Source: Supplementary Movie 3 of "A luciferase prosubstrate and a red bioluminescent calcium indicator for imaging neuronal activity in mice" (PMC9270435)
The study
The authors make a luciferase prosubstrate and a red bioluminescent calcium indicator, BRIC (a luciferase fused to a red fluorescent protein, with a calcium-sensing insert), and test them in cultured cells, mouse brain slices and living mice.

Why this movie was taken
It tests the indicator in brain tissue. An acute 350 µm slice was cut from a mouse about 3 weeks after AAV injection into the hippocampus to express BRIC in neurons (synapsin promoter). The slice sits in imaging buffer with the luciferin DTZ (100 µM). No excitation light is used; pseudocolour shows emitted light (bar 20 to 350, dark blue low, yellow to white high). BRIC is designed to be brighter when calcium is higher; light can also fall as substrate is used up, and the paper describes a baseline correction for this. High-potassium buffer, used to depolarise neurons, is pumped in slowly over about 42 s during filming; its start is not marked. Single panel, 4x objective, 2 s exposures without gaps; no clock or scale bar.

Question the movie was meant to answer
Does light emission from the slice change when high-potassium buffer is added, and if so, when and where?

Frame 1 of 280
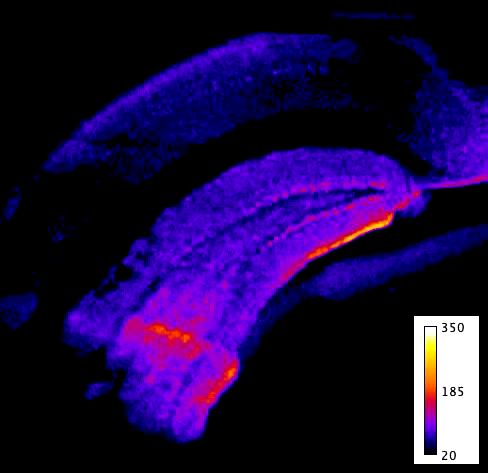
The hippocampal neurons in this slice are probably near their resting state, emitting modest light before any identifiable response to potassium. In the living circuit, pyramidal cells and dentate granule cells sit in tightly packed layers, with their dendrites and axons in the paler-staining layers between. Resting neurons use pumps and buffers to hold cytosolic calcium near 100 nM. Raised external potassium weakens the gradient that keeps them negative inside, so they depolarise, voltage-gated calcium channels open, and released glutamate can recruit neighbours. BRIC should turn that calcium rise into extra light as its luciferase oxidises DTZ.

Emission already outlines the arched hippocampus beneath a dimmer cortex, the two separated by a dark band that is probably white matter with few labelled cell bodies. Most of the hippocampus lies low on the scale, but thin laminae running along the arch, a strip on its inner margin and patches at its far end are brighter. These probably reflect denser BRIC-expressing cells or processes, better access to DTZ at tissue edges, or higher calcium; one frame cannot separate these. The useful test is therefore how each region changes from its own baseline.

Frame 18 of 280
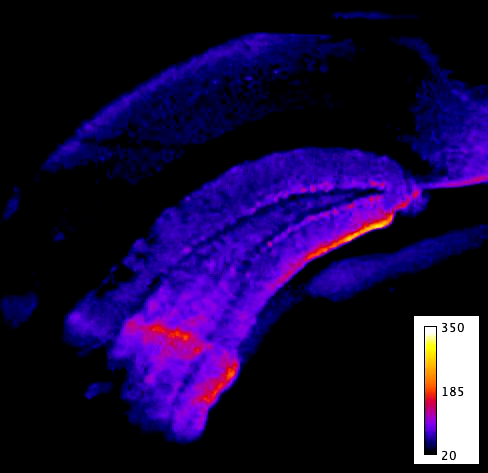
The slice has not yet responded to potassium: over roughly 34 s (if each frame is one 2 s exposure), no layer brightens and no wave starts. Light instead drifts slowly down, most clearly in the cortex, where already weak emission sinks toward the bottom of the scale. The outer hippocampus and the bright patch at its far end also fade slightly, while the strip on the inner margin roughly holds.

A gradual loss without a front suggests chemistry more than circuit activity. BRIC's luciferase uses up DTZ as it makes light, and diffusion into a thick slice probably cannot fully replace it; gradual loss of luciferase activity could add to the fade. The exposed inner margin may hold better because DTZ reaches it more easily. A slow settling of resting calcium would look similar, and BRIC intensity alone cannot exclude it. The stable laminar pattern fits fixed differences in expression or substrate access, so a real calcium response must rise against this falling baseline.

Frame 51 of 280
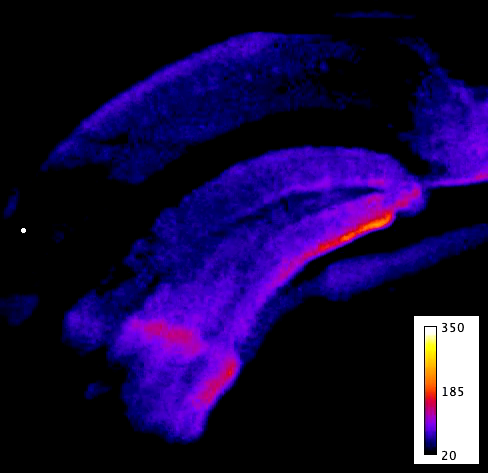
The slice leaves its uniform fade and splits regionally, but no strong depolarisation response has begun. From about frame 33, the outer hippocampus away from the midline, the inner-margin strip and both far-end patches lose light, the outer arch by about a fifth. From the same moment, the cortex, the midline tissue and the tissue beneath the hippocampus brighten modestly, and by about frame 45 the hippocampus nearest the midline turns up too.

Simple depletion of DTZ could explain the hippocampal fall but not the simultaneous cortical rise, so something in the bath has probably changed, perhaps the start of buffer inflow. Incoming buffer could dilute or redistribute DTZ and oxygen, or potassium may be starting to depolarise cortical neurons and raise their calcium. The rise is too weak and diffuse to choose between these.

The beaded laminae, probably rows of BRIC-expressing cells, lose more than half their contrast over the same 40 s. That suggests the slice shifted out of focus as fluid entered, so their lost peaks need not mean falling calcium; blur alone would not dim the broad outer hippocampus.

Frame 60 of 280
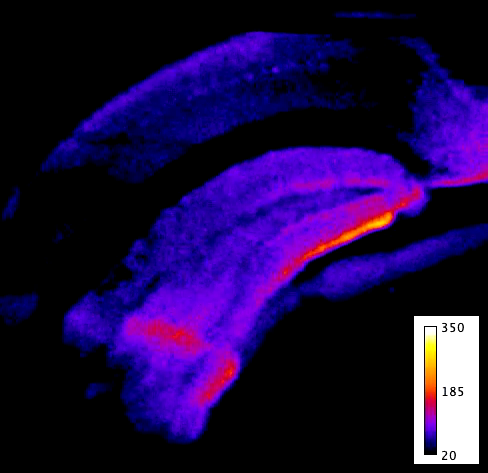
The hippocampus now reverses its decline and brightens as a whole, while the cortex and midline tissue keep rising more gently. Over about 18 s, the outer hippocampus gains roughly a fifth to a quarter of its light, the lamina beneath it and the inner-margin strip follow, and the far-end patches trail. The cortex and midline tissue gain about a tenth, continuing the rise they had already begun. No sharp front crosses the tissue.

This recovery shows that the earlier hippocampal dip was not simply irreversible loss of substrate or enzyme. Because every region gains, better DTZ or oxygen supply after mixing could account for part of it. The larger gain in the hippocampus suggests something more: potassium is probably beginning to depolarise hippocampal neurons, letting calcium in through voltage-gated channels. A slow, graded rise would fit gradual potassium entry into a thick slice, whereas a regenerative wave such as spreading depolarisation should show an advancing front.

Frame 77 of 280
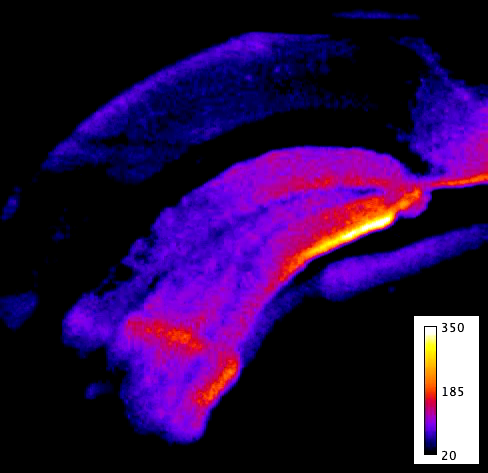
The hippocampal neurons shift from a gradual climb to a much faster response, probably as depolarisation passes the threshold for stronger calcium entry. For about 28 s the hippocampus and midline tissue gain light slowly, most strongly in the narrow bright band below the midline cortex; then, within about 6 s (frames 74 to 77), the crown of the arch brightens through its outer band, deeper lamina and the tissue beside the inner-margin strip, while the strip nears the top of the scale. The outer arch farther from the midline starts only a few seconds later, and the far-end patches rise more gently.

Diffusing potassium alone should produce a smooth rise, so this acceleration suggests amplification: voltage-gated calcium channels open steeply with depolarisation, and released glutamate could recruit neighbours. It revises the earlier purely graded reading. As the hippocampus surges, the middle and upper cortex above it dims by about a tenth, which argues against a slice-wide surge of DTZ. Lower calcium there, or a local change in DTZ or oxygen, could explain that dip; the light alone cannot say.

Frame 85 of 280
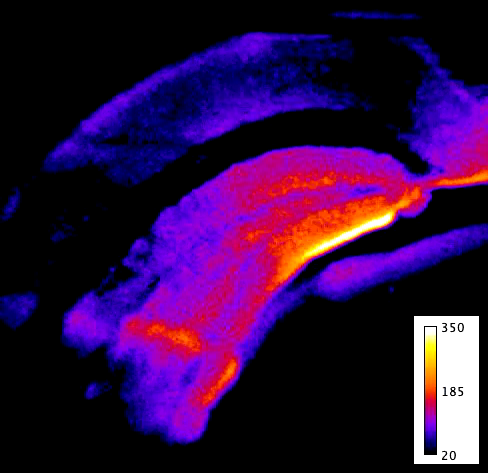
The hippocampal response now takes in nearly the whole arch. The fast rise appears outside the crown with a lag of only about 2 to 4 s, and over the 16 s all of the arch climbs together, most steeply in its inner middle part. The outer lamina, probably a row of principal cells, stands out again, the dim band between it and the deeper lamina fills in, and the inner-margin strip nears the scale's top. Neurons farther from the midline gain less, and the far-end patches change little.

Such a near-simultaneous rise over roughly two millimetres, judged from typical hippocampal size, is several-fold faster than spreading depolarisation, which runs at 2 to 6 mm/min [PMC8094470] and at about 4 mm/min from CA3 to CA1 in mouse slices [PMC8663723]. Potassium bathing the whole arch and bringing it to threshold almost at once, perhaps helped by synaptic recruitment, fits better.

In cortex, the deep layer brightens beside the dark white matter from about frame 78, first above the crown, while the upper layers stay dimmed. This separate onset suggests that bath potassium started a second local response, rather than hippocampal activity crossing the white matter.

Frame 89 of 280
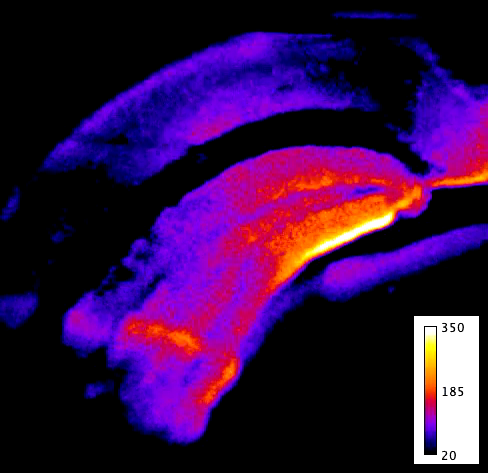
The main response now shifts to the cortex, where probably depolarised deep-layer neurons are taking up calcium. Over about 8 s, their light climbs beside the white matter, strongest at a focus away from the midline, and the rise widens toward the middle layers, into lateral cortex and along the layer toward the midline. The surface begins to recover from its small dip. The deep position could mean that these neurons respond first, or only that more of them carry BRIC, since virus from a hippocampal injection can label the cortex above.

The hippocampus reaches a plateau almost everywhere at once: the outer band, the laminae and the inner-margin strip make small last gains, and neurons farther from the midline level off without being overtaken by a later front. This shared plateau weakens the idea of a self-propagating wave through the arch. One region levelling while another rises also argues against a slice-wide DTZ surge, leaving local potassium arrival and neuronal excitability as the likelier causes.

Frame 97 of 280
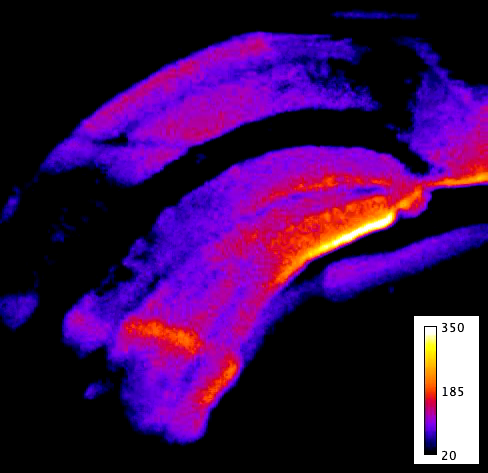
A front has now crossed most of the cortex, while the outer hippocampus is already past its peak. The response that began in the deep layer above the arch reaches lateral deep cortex and the surface band at about frames 93 to 96. It climbs smoothly through the depth in about 18 to 20 s, including the dimmer middle band. If the cortex is about 1 mm thick, that is roughly 3 mm/min, within the range reported for spreading depolarisation, 2 to 6 mm/min [PMC8094470]. Depolarised cells releasing potassium and glutamate onto their neighbours could carry such a front, although the surface band brightens along most of its length within about 7 s, so staggered potassium entry fits too. That band already emitted light, so it contains BRIC, and its delay makes a deep-first response more likely than a simple difference in labelling. It could be upper-layer neurons or the apical dendrites of deeper ones.

The outer hippocampus fades and its bright lamina thins, while the inner-margin strip largely holds and the far-end patches gain slightly. Calcium channels are probably inactivating as pumps clear calcium, although faster DTZ use during the peak could add to the fall.

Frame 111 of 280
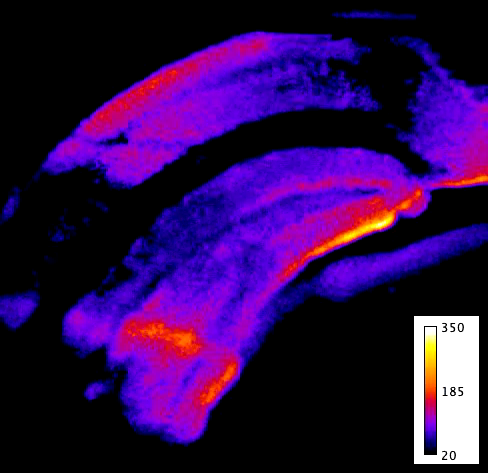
The hippocampus is now coming down from its peak, while the cortical response shifts outward and sideways. Between about frames 97 and 104 the outer lamina loses its brightest stretch and the tissue beside the inner-margin strip drops by a fifth, then both fade more slowly. The strip itself now falls, and the dim band between laminae reopens. Neurons probably inactivate calcium channels and pump calcium out even if potassium stays high. The outer arch farther from the midline, which had roughly doubled its light, loses a third of it and returns toward its dim level before the rise; calcium clearance could explain this, with local DTZ depletion adding to it.

In cortex, the deep layer above the arch fades as the surface band and lateral deep cortex brighten. This moving peak fits sequential recruitment, by spreading depolarisation or staggered potassium entry. The far-end hippocampal patches hold and the tissue around them gains slightly, perhaps a late, weak response. Such opposite changes argue against uniform substrate loss.

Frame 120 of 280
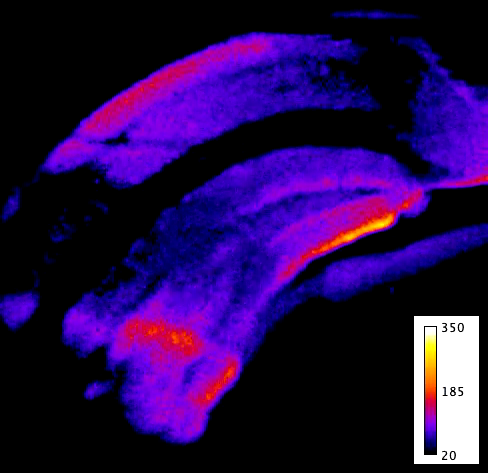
No region gains light now, and the slice is in a shared decline. Over about 18 s, the midline tissue and lateral deep cortex fall fastest, by about a fifth, while the cortical surface band, recruited last, loses only about a twentieth and remains the brightest cortical layer. The far-end hippocampal patches, which had been holding, fade with them.

Calcium is probably falling as channels inactivate and pumps and exchangers clear it. But regions that peaked at different times now dim together, so a common cause such as DTZ depletion probably contributes more than before. The opposite regional changes noted earlier can no longer be used against it. The hippocampus loses a similar tenth or so nearly everywhere, from the inner-margin strip to the already dim outer arch, so the strip's exposed edge gives no sign of better DTZ supply. The late fall of the surface band fits recovery that follows the order of recruitment. The cortex still outshines its dim state before potassium, so some calcium elevation probably persists.

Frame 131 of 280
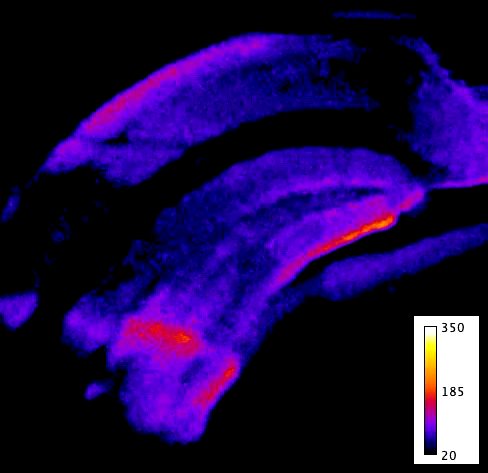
The slice keeps relaxing without any new recruitment, and over about 22 s the loss is uneven. The middle and lateral deep cortex fall by about a fifth and the surface band shrinks to its lateral stretch. The inner-margin strip and the tissue beside it fall just as much, and the outer hippocampus near the midline loses about a seventh. The far-end patches, the outer arch and the tissue beneath the hippocampus lose a tenth or less, and the midline tissue stops falling.

If DTZ loss alone were uniform, every region should lose a similar fraction of its light. Instead the largest falls are in tissue that had risen most, in both hippocampus and cortex, so falling calcium probably contributes, as channels inactivate and pumps and exchangers clear it. Local depletion where light output was recently highest could look similar. Hippocampus and late-responding cortex now decline at about the same pace, so the timing of the response no longer separates them.

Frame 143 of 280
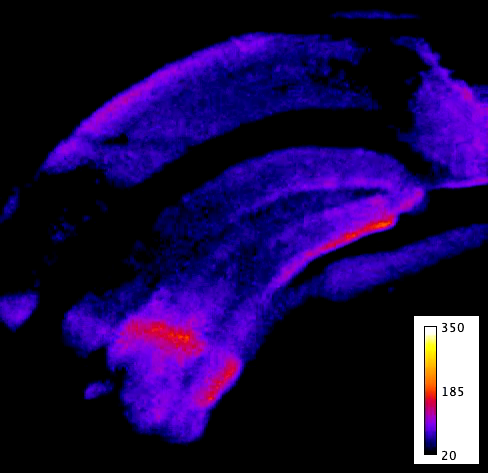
The midline cortex rises a second time while most of the slice keeps relaxing. This tissue had already about doubled its light earlier and then fallen; over about 24 s it now regains roughly a sixth, with a clear step near frame 134 and a small focus near its surface by the end. Its neurons are probably taking up calcium again, either because they have recovered enough excitability to respond to the remaining potassium or because depolarisation is spreading in from tissue outside the view. Fresh DTZ reaching that region could also add light.

Lateral cortex continues to fall through its middle and deep layers, and the surface band weakens along its length, as expected if calcium is being cleared. The inner-margin strip narrows, and the outer arch farther from the midline sinks by nearly a fifth; slow DTZ loss is plausible there. The far-end patches pause in their decline and regain about a twentieth near frame 140 before slipping back. The late phase is again regional, not one shared decay.

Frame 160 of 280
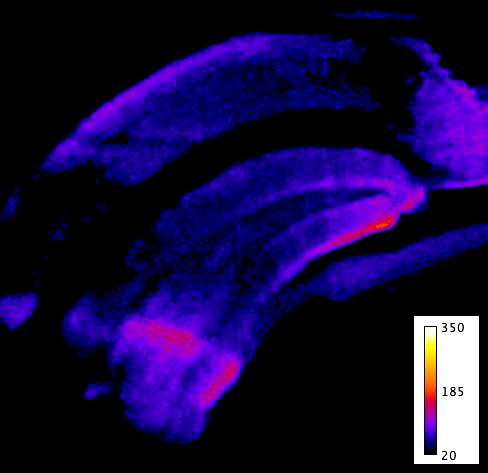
Most of the slice relaxes further, but the outer arch now turns. At the far end of the hippocampus, both patches and the tissue around them dim steadily over about 34 s, and the larger patch loses its brightest core and about a fifth of its light. If their earlier gain was a weak potassium response, calcium is probably now being cleared there. These patches were bright before potassium arrived, though, so locally rapid DTZ use could explain much of the loss.

The midline cortex brightens a little more until about frame 151, then eases back, so its second rise is brief. Channel inactivation and calcium extrusion fit this, though a passing supply of fresh DTZ remains possible.

The inner-margin strip fades by about a quarter at its end away from the midline, and the cortical surface band keeps weakening. The hippocampal laminae near the midline are almost steady. The dim outer arch farther from the midline bottoms out near frame 151 and then regains about a tenth or more, so its loss was not simply irreversible; returning calcium or returning DTZ could do this.

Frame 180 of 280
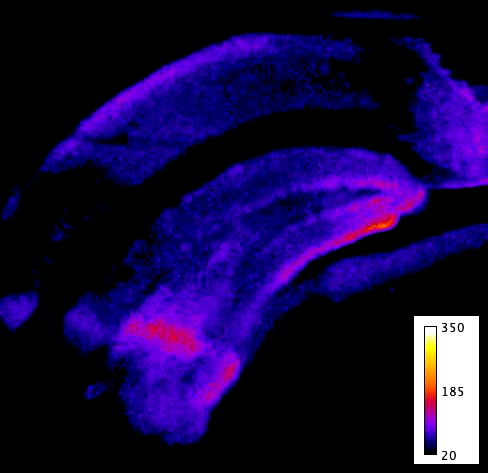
The second, slower hippocampal rise now spreads inward from the outer arch. The outer arch farther from the midline, which turned first, has gained about a quarter; the middle arch follows with nearly half, a faint new streak appears in it, and the inner-margin strip brightens again at its end away from the midline. The larger far-end patch turns later still, dimming until about frame 167 and regaining its bright core by frame 180, while the smaller patch falls until about frame 173. The laminae near the midline gain only slightly.

This tissue had also taken part in the first response, so its neurons are probably taking up calcium again, as cells recover enough excitability to fire or as potassium reaches an effective level deeper in the slice. No sharp front crosses the arch, although the turning point shifts across it over about half a minute. DTZ diffusing back in after the peak could look similar. Midline cortex meanwhile fades and the upper cortex above the arch gains only a few per cent, so any resupply would have to be local.

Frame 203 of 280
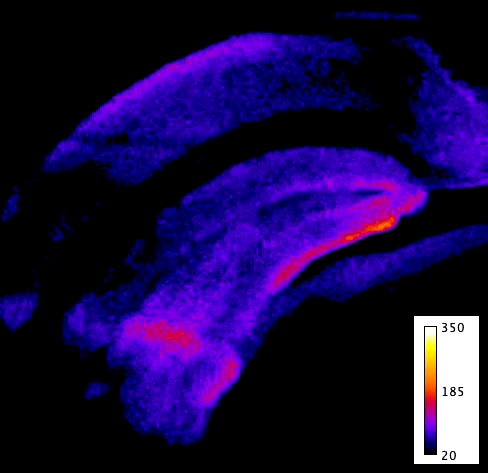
The second hippocampal rise keeps shifting inward and toward the midline. Over about 46 s, the faint streak broadens into a diffuse glow that fills the middle arch and approaches the outer lamina. The inner-margin strip brightens too, by about a fifth at its end away from the midline. The outer arch, where this phase began, and the larger far-end patch level off, while the smaller patch gains.

Neurons in the middle arch are probably admitting calcium as slowly arriving potassium depolarises them, perhaps helped by potassium and glutamate from neighbours. The rise is gradual and its edge diffuse, so it lacks the abrupt onset of the first response and fits slow diffusion better than a regenerative wave.

The cortex above the arch now brightens as well, by roughly a fifth in its middle and upper layers, so this second rise is not confined to the hippocampus and wider DTZ resupply becomes more plausible. Midline cortex and lateral deep cortex still fade, however, and the tissue beneath the hippocampus is level, so any resupply is uneven.

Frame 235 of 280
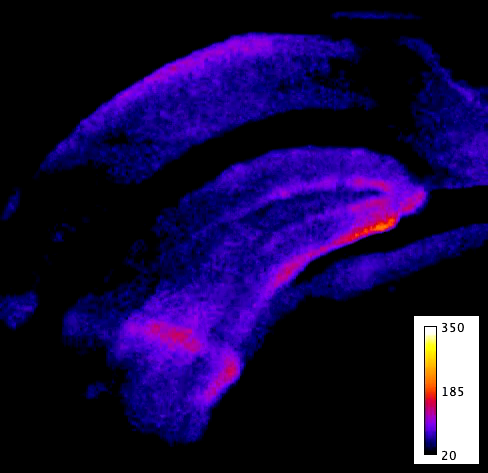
The second hippocampal response is now passing from the middle arch to the outer lamina. Over about 64 s, the middle arch's diffuse glow fades gradually by about a tenth. Meanwhile the lamina, probably a row of principal cells, gains light and becomes traceable farther from the midline. The clearest change is a small spot just beneath its middle, which brightens by about half between frames 208 and 232 and then stays bright. The inner-margin strip weakens slightly but keeps its bright core, and the larger far-end patch loses about a tenth.

Neurons in the middle arch are probably clearing calcium as channels inactivate, while lamina cells admit it again as they recover excitability or potassium builds up around them. The local spot could be a small group of cells crossing threshold. The shift continues the midline-ward progression, over tens of seconds and without a sharp front, so slow diffusion still fits better than a regenerative wave. The lamina's early beading has not returned, so regained focus is an unlikely cause. Local DTZ depletion and resupply remain possible.

Midline cortex fades further, while the cortex above the arch gains a little more and levels off.

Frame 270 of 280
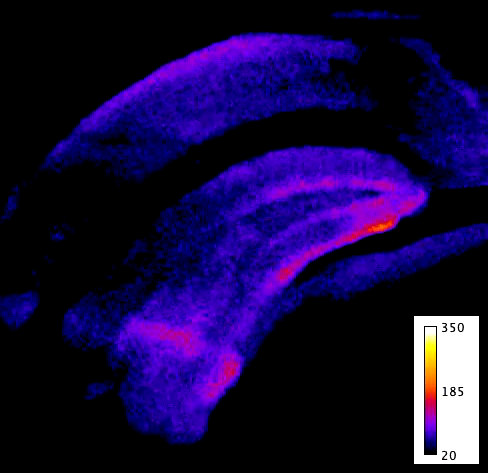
The slice now drifts slowly, with part of the hippocampus still gaining while most other tissue declines. Over about 70 s, the remnant of the second response moves slightly toward the midline: tissue nearer the far end darkens, while the dim gap beside the outer lamina partly fills and the deeper lamina becomes a little clearer. The outer lamina evens out, losing some of its brightest stretch near the midline but gaining about a tenth farther out. These neurons may still be admitting calcium as potassium equilibrates, but changes this small could equally reflect local DTZ supply.

Elsewhere light falls or holds. The larger far-end patch gradually loses much of its core, the lateral part of the cortical surface band weakens and midline cortex dims further, while the smaller patch, the cortex above the arch and the tissue beneath the hippocampus stay level. Calcium clearance and DTZ depletion probably both contribute to the losses. The laminae and inner-margin strip remain distinct, fitting lasting differences in BRIC expression or DTZ access. Without a calcium-insensitive luciferase control, their remaining light cannot be read as persistently raised calcium.

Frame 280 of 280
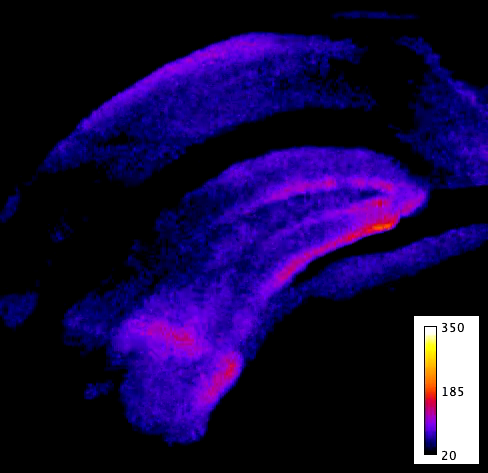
The slice shows no clear new response in the last 20 s. The outer lamina, the inner-margin strip and the far-end patches vary no more than they do between neighbouring frames, so calcium and DTZ supply are probably changing too slowly to detect here. The larger far-end patch's decline does not continue visibly.

Over the whole movie, emission did change: first and most steeply across the hippocampal arch, almost at once from about 148 s, then as a front through deep to surface cortex at about 165 to 190 s, with later, weaker rises in the midline cortex, the outer and middle arch, and the cortex above the arch. The abrupt onset and the differing regional timing fit depolarisation opening voltage-gated calcium channels, with local recruitment likely in cortex. The slice does not return to its start: the cortex above the arch ends brighter, the strip and far-end tissue dimmer. Slow potassium entry, a shift in focus and uneven DTZ supply probably shaped the slower changes. Because the start of potassium inflow is unmarked, this movie alone cannot give the response delay or prove that potassium triggered each rise.

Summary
Resting neurons keep cytosolic calcium low. High external potassium depolarises them and opens voltage-gated calcium channels, and BRIC should report the calcium rise as extra light while its luciferase oxidises DTZ. Times assume 2 s per frame. For about the first 65 s the slice dimmed slowly, probably through DTZ use. From then to about 105 s the cortex and midline tissue brightened modestly, much of the hippocampus dipped and the tissue blurred, which may mark buffer inflow. The whole slice then climbed gradually. At about 148 to 160 s the hippocampal arch brightened steeply and almost at once, and it peaked together near 180 s. In cortex a front followed, from the deep layer above the arch at about 165 s to lateral deep cortex and the surface at about 185 to 192 s. All regions then dimmed, probably as channels inactivated and calcium was cleared, with DTZ loss contributing. Midline cortex, which had already doubled its light, rose again weakly at about 255 to 300 s. From about 300 s a slower hippocampal rise began in the outer arch, spread to the middle arch, far end and inner margin, and reached the outer lamina later; from about 340 to 460 s the cortex above the arch also regained light. By 558 s the slice was nearly steady, with the cortex above the arch brighter than at the start and the inner-margin strip and far-end hippocampus dimmer.

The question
The movie answers this partly. Emission clearly changes, and the change is regional: the hippocampal arch first (frames 74 to 80, peaking near 90), then deep cortex (from frame 78, mainly 84 to 93) and the cortical surface (frames 93 to 113). The midline tissue rises gradually to a peak near frame 100. Weaker second rises follow in midline cortex (frames 126 to 151), the outer and middle arch (frames 151 to 203) and the cortex above the arch (frames 170 to 230). The abrupt onset and opposite changes in different regions fit calcium entry better than uniform DTZ loss or supply. However, potassium inflow is unmarked, so delay and cause cannot be established, and without a calcium-insensitive luciferase, local DTZ, oxygen or focus changes remain possible.

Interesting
First, the hippocampal rise accelerated abruptly and appeared across the arch within about 4 to 6 s, several-fold too fast for spreading depolarisation at 2 to 6 mm/min [PMC8094470]. Potassium bathing the whole arch to a shared threshold is likelier, perhaps with synaptic recruitment. I am fairly confident of the near-simultaneity, less of the cause. Blocking glutamate receptors or sodium channels, and recording extracellular voltage at two sites, would help separate these.

Second, a cortical front ran from the deep layer to the surface in about 20 s, roughly 3 mm/min if the cortex is 1 mm thick, and the upper cortex dimmed slightly before it arrived. This speed fits spreading depolarisation, but staggered potassium entry could look similar. I am confident of the order but not its cause. Reversing the flow direction, recording voltage across the layers and layer-restricted BRIC expression would test this.

Third, the later hippocampal rise began in the outer arch, which had already responded once, and moved inward and toward the midline over tens of seconds, while the cortex above rose too. It could reflect slow potassium entry, recovered excitability or returning DTZ. My confidence in a calcium cause is low. A calcium-insensitive luciferase control, a simultaneous fluorescent calcium indicator and potassium electrodes would separate these, and calcium channel block should abolish a true calcium rise.

